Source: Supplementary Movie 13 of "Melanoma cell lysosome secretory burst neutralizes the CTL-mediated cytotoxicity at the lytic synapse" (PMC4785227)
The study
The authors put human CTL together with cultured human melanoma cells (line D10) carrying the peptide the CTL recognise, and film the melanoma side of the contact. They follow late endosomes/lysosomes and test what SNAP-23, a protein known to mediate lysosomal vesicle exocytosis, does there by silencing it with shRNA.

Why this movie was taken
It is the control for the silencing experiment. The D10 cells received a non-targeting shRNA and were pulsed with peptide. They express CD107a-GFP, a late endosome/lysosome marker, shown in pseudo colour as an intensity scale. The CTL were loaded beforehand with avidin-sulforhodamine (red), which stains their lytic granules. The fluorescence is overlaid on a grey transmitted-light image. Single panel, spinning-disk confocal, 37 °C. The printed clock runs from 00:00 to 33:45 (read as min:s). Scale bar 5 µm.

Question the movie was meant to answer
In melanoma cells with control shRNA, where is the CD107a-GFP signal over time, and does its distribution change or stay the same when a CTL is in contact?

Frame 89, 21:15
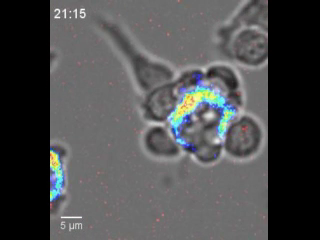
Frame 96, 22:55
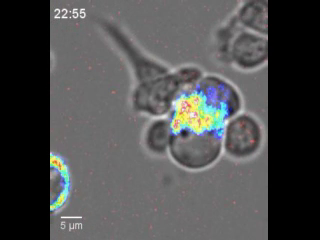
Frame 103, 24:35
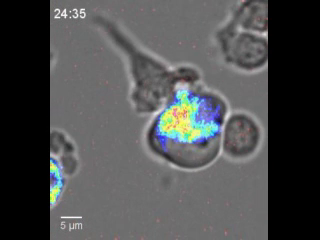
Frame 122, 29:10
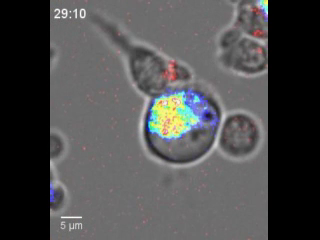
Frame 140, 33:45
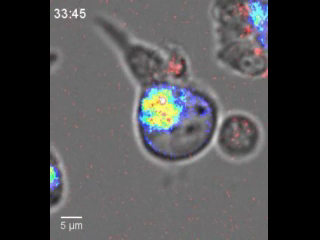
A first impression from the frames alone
Lysosomes go from a cortical ring to one dense block on the attacker's side, about 13 min after contact. Seen: the marker forms an almost closed ring at 20:00, an arch facing the attacker by 20:50-21:15, a solid mass by 22:55, and a compact off-centre block held until 33:45 while the cell barely moves. Known: in other work, melanoma lysosomes relocate to the synapse within seconds of attack, and this is much slower. Inference: the slow step may be a collective change, such as centrosome reorientation or contractile sorting, rather than single lysosomes answering membrane damage. The block stays microns deep and lies under the granule-poor lobe, which fits centrosomal clustering better than a docked layer.

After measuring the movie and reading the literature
Lysosomes pile up as attacked melanoma cell bulges
In one melanoma cell under killer T cell attack, a lopsided ring of lysosomes filled in to one dense mass within about two minutes, in the same minutes that the cell pushed out large smooth bulges, which may mean whole-cell collapse rather than an aimed response; whether the cell was dying was not tested.

Untested first. This movie has no death dye, nuclear or centrosome label, or z-stack, so dying, transport and true shape cannot be decided. Everything below about the block rests on one cell.

What is seen. The lysosomes begin as a lopsided ring, thick on one side of a clear zone, before any contact (0.38 R off centre). Between 20:50 and 22:55 the clear zone fills: the signal share in the inner half-radius goes from 0.06 to 0.46 and stays near there. The first reader's sequence is real. In the same minutes, large smooth, marker-poor bulges appear opposite the T cell and at upper right and later merge into a smooth sphere. The cell therefore does not 'barely move'. Outline motion drops only afterwards, from 16.9 in frames 92-104 to 7.6 at the end.

What speaks against a turn toward the attacker. The signal already pointed within 10 deg of the T cell at frame 84, before the block, was 29 deg off at 92, and 3-16 deg off later. A swing of an existing cap came just before filling (176 to 105 deg), which fits rolling as well as transport.

Explanation. I favour whole-cell deformation or collapse late in the attack, perhaps lytic dying, at about 50%; a roll or section change about 28%; active collective relocation about 15%. Both other control-shRNA movies opened (2 of 2, one cell each) end as smooth spheres, and propidium entry precedes rounding in Movie 2. Against this, the block itself is absent in 2 of 2 other CD107a movies: Movie 5 does not bulge, but Movie 11 looks rounder and smoother and still keeps a rim, though it is SNAP-23 silenced. The one dye-marked dying cell shows no one-sided bulge.

The paper. It scores early enrichment, 5 min after contact, and Fig. 6a shows this movie only to 20:50, just before the block. The passages and supplement legends read do not describe the late state. The nearest opened papers cover organelle relocation in apoptosis and ballooning in lytic death. What remains new is their possible combination in one T-cell target.

Deciding test: z-stacks of CD107a-GFP with nuclear, centrosome and death labels in many pulsed and unpulsed cells. A block only with dye entry means collapse; one in dye-negative cells that needs dynein supports the first reader; no change in three dimensions means a section effect.

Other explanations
1. Roll, focus or section change, the plane leaving the nucleus and cutting the cap face-on: about 28% as main cause, and likely a contributor. For: single plane; hull-based angle swings 176 to 105 deg just before filling; earlier lifting of the cell. Against: real bulges in transmitted light at the same time. Not testable without z-stacks.
2. Active collective relocation, centrosome-led or contractile (first reader): about 15%. For: mass 3-16 deg from the T-cell direction at frames 98-140. Against: already 10 deg at frame 84, before the block; a cap was present before contact; simultaneous deformation; 0 of 2 other CD107a movies show a block. Not testable without a centrosome label or inhibitors.
3. A slow form of the paper's synaptic exocytosis: about 4%. A bulk mass, not a docked layer, and later than the paper's 5-10 min window.
4. Display or label artefact: about 3%. Shape change is visible with transmitted-light change, but the neighbour control is noisy.

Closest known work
Nearest opened: PMC4785227 (source; same movie; early synaptic CD107a enrichment). What is left as new: the late filling-in to one mass together with bulging, in one cell.
PMC3972681 (opened, passages): review, organelles generally relocated or degraded in apoptosis, with cytoskeletal change; differs: drug-treated, fixed cells, no T cell.
PMC6294780 (opened, passages): pyroptotic macrophages, smooth membrane and balloon-like protrusions at loss of membrane integrity, LysoTracker decay, nuclear rounding; differs: acidity dye, no clustering in passages read.
PMC11458426 (opened, passages): tumour-side synapse as a polarised secretory domain; cites early lysosome mobilisation in melanoma.
PMC8410835 (opened, passages): additive sublethal hits and nuclear-envelope rupture in melanoma; no lysosome positioning in passages read.
PMC8849291 (Filali 2022): tried, not in the open collection; known only through PMC11458426.

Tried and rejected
Spliced or repeated frames: duplicates found, but the transition spans several distinct frames. Gain step: unlikely, though the neighbour control is noisy. Turn to the attacker during block formation: not shown, since frame 84 already points within 10 deg. Simultaneous stop of blebbing: rejected, motion is still 16.9 in frames 92-104. True swelling: not proved. Movie 15 motion (14.8 to 9.9, not monotonic, reference box 7-14) discarded; Movie 2 texture index did not track rounding. Movie 5 metric breaks up on sparse dots (central up to 0.27 on small hulls), so its negative rests on viewing. Movie 11 never exceeds 0.19 central but is silenced and short. Literature search found no match, open titles and abstracts only.

